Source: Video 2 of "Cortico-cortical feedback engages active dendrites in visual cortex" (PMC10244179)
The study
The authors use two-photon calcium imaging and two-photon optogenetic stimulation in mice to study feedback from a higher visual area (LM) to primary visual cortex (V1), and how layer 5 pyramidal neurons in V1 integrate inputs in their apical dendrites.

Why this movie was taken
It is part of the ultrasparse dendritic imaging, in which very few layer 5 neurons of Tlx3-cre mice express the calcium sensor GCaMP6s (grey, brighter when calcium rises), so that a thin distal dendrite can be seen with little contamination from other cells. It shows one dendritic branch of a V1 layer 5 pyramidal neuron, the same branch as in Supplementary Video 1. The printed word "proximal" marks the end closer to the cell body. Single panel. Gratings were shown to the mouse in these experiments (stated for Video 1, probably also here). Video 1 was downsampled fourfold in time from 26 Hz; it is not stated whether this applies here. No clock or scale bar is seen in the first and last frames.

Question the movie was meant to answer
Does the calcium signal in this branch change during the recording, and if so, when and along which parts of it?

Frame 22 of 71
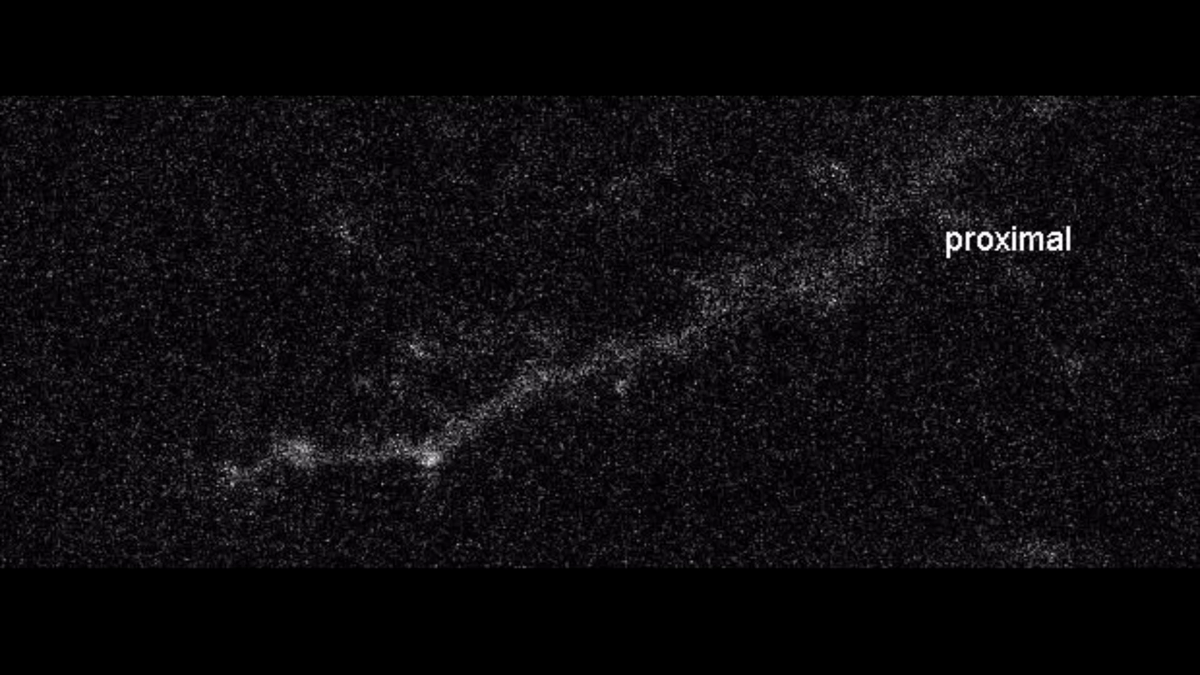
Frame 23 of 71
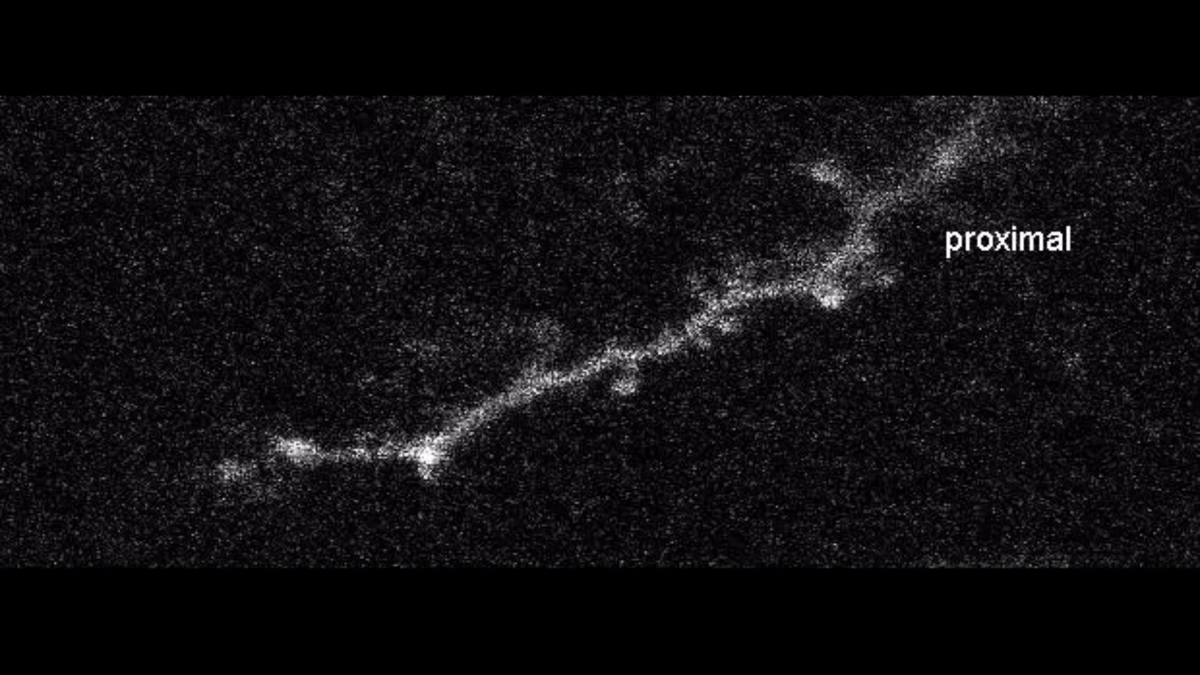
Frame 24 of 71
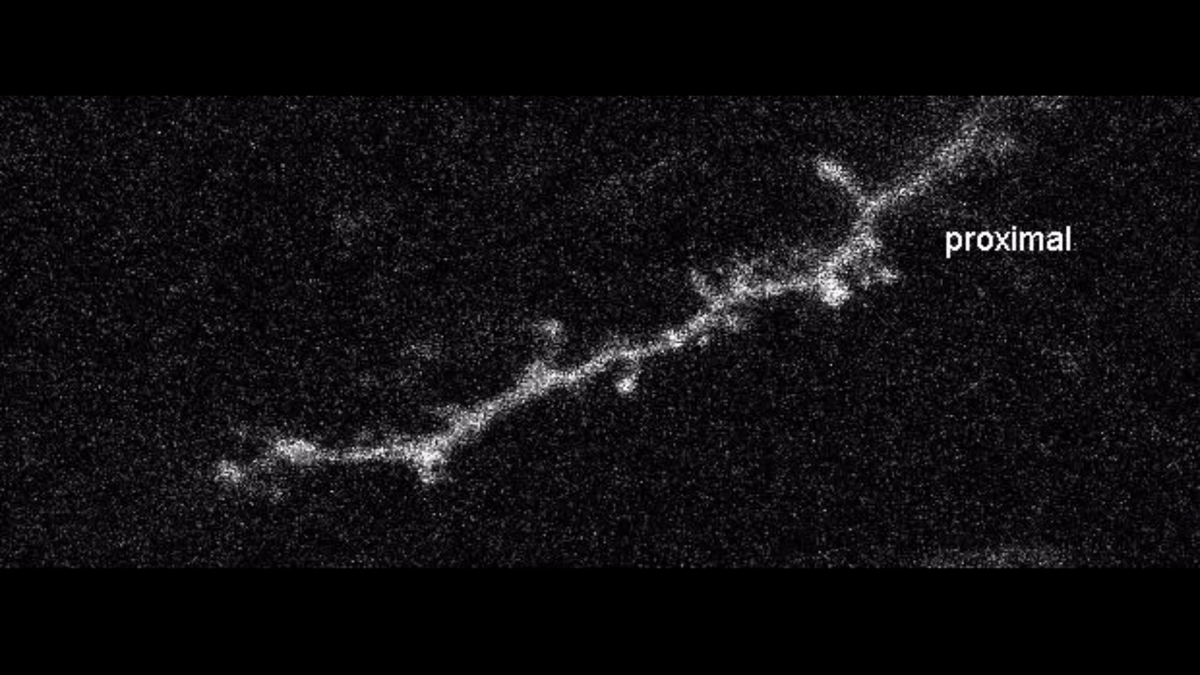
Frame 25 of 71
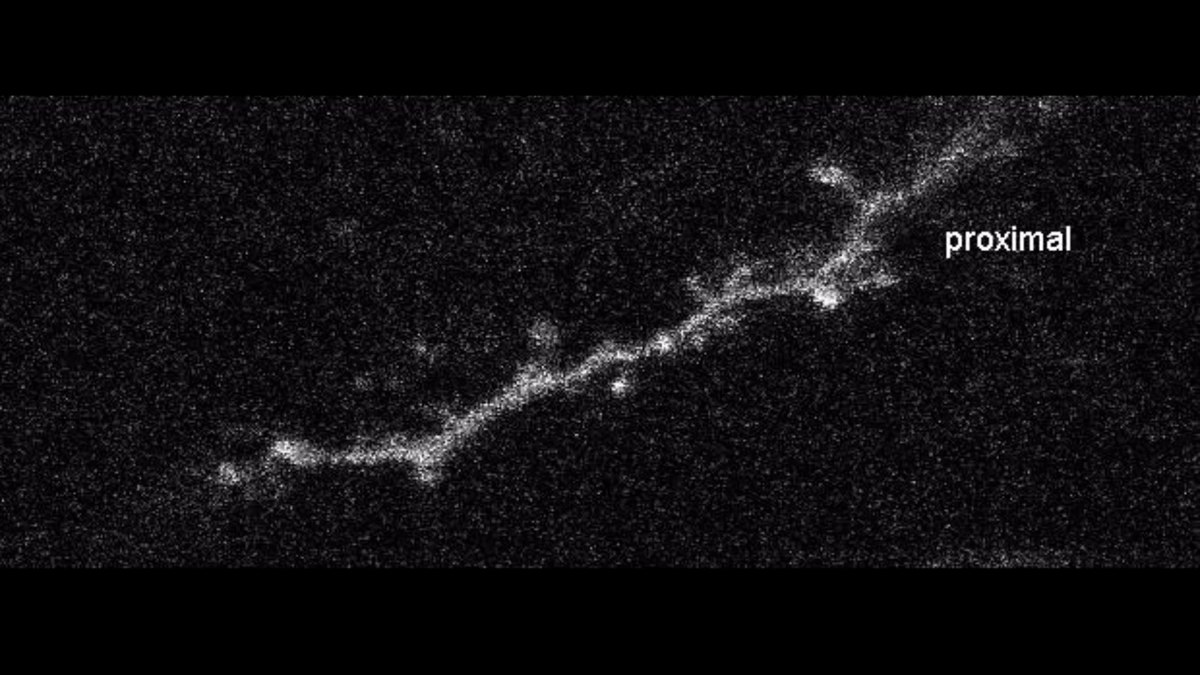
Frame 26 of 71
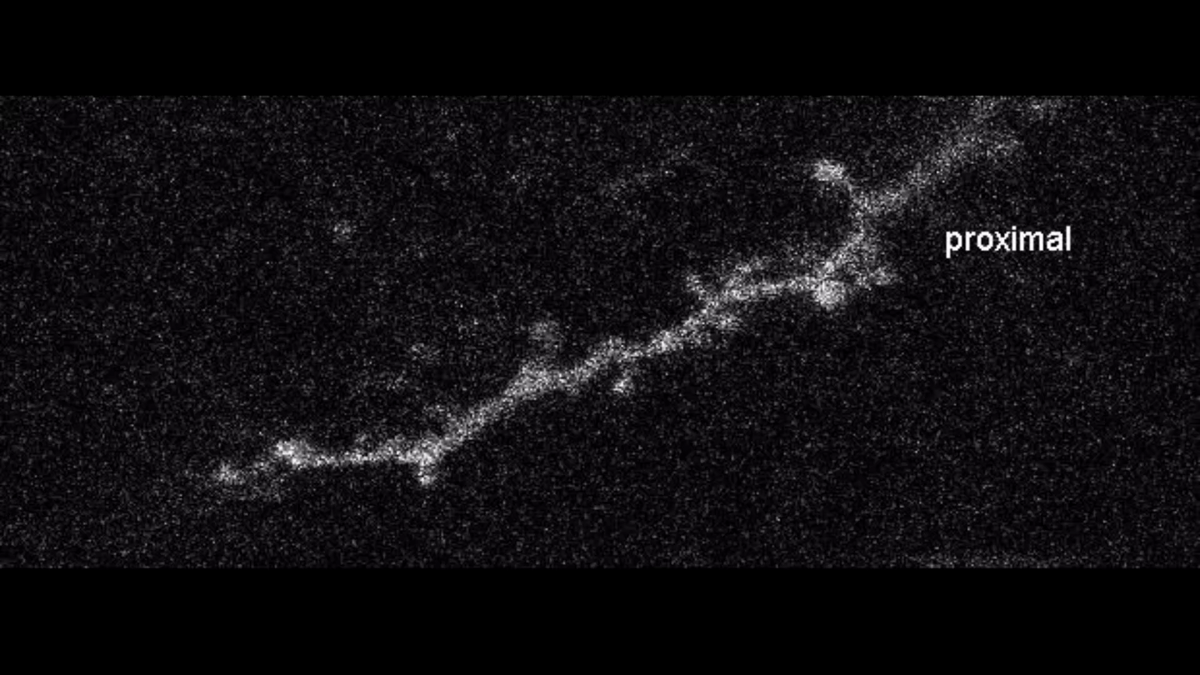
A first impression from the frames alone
The branch-wide calcium event appears first at the bend and distal swelling, then fills the branch toward the soma side. Seen: in frames 21 to 22 the bend and swelling brighten while the mid-shaft lags and the proximal turn is still faint; in frame 23 the bend is the brightest point and in frame 24 the branch evens out. Knowledge: clustered input with NMDA receptor opening can start a dendritic spike, whereas a backpropagating burst would arrive from the proximal end. Inference: a distal start that spreads fits, and my notes record the bend as the hotspot of the local event in Video 1. The lead is about one frame, and the proximal end was out of focus just before, so channel density, small volume or defocus could also produce it.

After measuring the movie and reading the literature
Two spots flash before whole branch lights up
In the single whole-branch calcium event of this movie of a mouse visual-cortex neuron, two small spots light up about one frame before the rest, but the branch itself then brightens with no measurable wave travelling towards the cell body.

Limits first. There is one global event (1 of 1 shows the lead), chosen after it was seen, with no soma, no full-rate frames and no calcium-independent marker. The trigger and mechanism are untested.

The movie shows a global calcium event in a distal tuft branch of a V1 layer 5 neuron. The first reader saw the bend and a distal swelling brighten first and proposed a distal start spreading towards the soma.

The early points are real. In frame 21 two spots stand out, at the bend and the swelling (z about 13; next 6). They reach about a quarter of their final rise while in-focus shaft beside the bend is at 2%. Other in-focus points with equally large responses do not lead.

The spread does not hold. The proximal turn was out of focus through frame 22 and sharp in frame 23. Against a baseline from the blurred frames it is already up 3.9-fold in frame 22, more than mid-shaft at 2.1-2.3. With the spots excluded, fraction of rise shows no gradient along the shaft (Spearman -0.23, p=0.45), and F/F0 is if anything higher proximally (0.62, p=0.025). Against this, uncorrected fractions in frame 22 favour the distal half, some proximal disks are low, and the focus match is approximate.

What are the points? They are compact, and the shaft between them is only slightly raised in frame 21. The swelling point fires without a branch event twice, once here and once in Video 1. I infer spine-like synaptic inputs. The bend point has no such isolated event, and both points stay about twice as bright as shaft during the decay, so bright or fast-reporting sites remain a serious rival. The Video 1 local event peaked at neighbouring, different points, which weakens the shared-hotspot argument.

None of the three other movies repeats it. Video 1 has no global event. Video 4's single event appears in all visible branches together, with a weak peak one frame earlier that I cannot call. Video 3 was too noisy to judge.

The paper describes only an entire-branch event, and Figs 3 and 4 and Extended Data Figs 4, 5, 8 and 10 do not plot onset order within it. The nearest paper opened reports raised synaptic input before tuft spikes across many events (PMC13612898). What remains is one example of a known kind, with an optical trap in the part that suggested spread.

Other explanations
1) Distal NMDA-type spike at the bend that spreads to the soma side (about 12%). For: earliest signal is distal; slight shaft rise between the spots in frame 21; raw, uncorrected frame-22 fractions favour the distal half. Against: no gradient in fraction of rise and, if anything, higher F/F0 proximally; little signal between the spots in frame 22. The Video 1 local event peaked at other points, (398,444) and (428,474), not (430,458). A fast local start within one frame is not excluded. 
2) Common onset late in frame 21, seen first at two bright or fast-reporting sites, with GCaMP supralinearity (about 23%). For: peak F/F0 9.1 and 6.7; both remain about 2x the shaft in the decay; frame-22 fraction correlates with peak dF/F at other points (0.34, p=0.001). Against: in frame 21 there is no such correlation (0.08, p=0.48), matched points do not lead, and the spot-to-shaft ratio falls from over 30 (small denominator) in frame 21 to about 2 by frame 24. 
3) Focus artefact for the spots (about 5%). Focus was changing in frame 21, yet the disks are about 20 in both earlier focal states and adjacent shaft is unchanged. For the apparent proximal lag, by contrast, defocus is the main explanation (about 80%). 
4) Chance overlap of unrelated spine events (about 5%), not excludable at n=1.

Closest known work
Nearest: PMC13612898 (passages read). Glutamate and calcium imaged together in L5 tufts; input on the spiking dendrite is raised before and after tuft spikes, with an abrupt component within about 140 ms. Same: local input around a large tuft event. Differs: glutamate sensor, premotor cortex, many events averaged; here two postsynaptic calcium points in one V1 event. Left as new: only that single example, at two identifiable points.
PMC6821494 (passages read): most dendritic transients coincide with global events; spines can be active independently; local modulation during global events not precluded. No two-spot lead in the passages read.
PMC6974354 (passages read): V1 L5 tuft signals are widespread and highly correlated, under 3% branch-specific; warns that spines above the shaft can be mistaken for local dendritic signals, which bears directly on this case.
PMC10244179 (source, opened): local events need two spines and the branch between them, without proximal activity.

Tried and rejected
Travelling wave along the shaft: no monotonic onset with narrow or wide integration. Proximal lag: largely defocus, by width and matched baseline. Same hotspot as the Video 1 local event: peaks differ by about 15 and 35 px. Bright-site explanation: matched points do not lead in frame 21, but the sites are also brighter in the decay, so it stays open. Positive control: the detector finds the Video 1 spine at (557,339) and the local event at (400,440) and (428,474). Temporal smoothing and drift: lag-1 noise correlation -0.06, drift mostly within 3 px, up to 4.5 px. Video 4: branches rise together in frame 78; largest frame-77 peak z 14 against 9.6 in a control frame, at a spot that is also the strongest in frame 78 (41), so a weak precursor is not excluded. Video 3: one probable branch-wide rise, my active-area measure is noise-dominated, no conclusion.

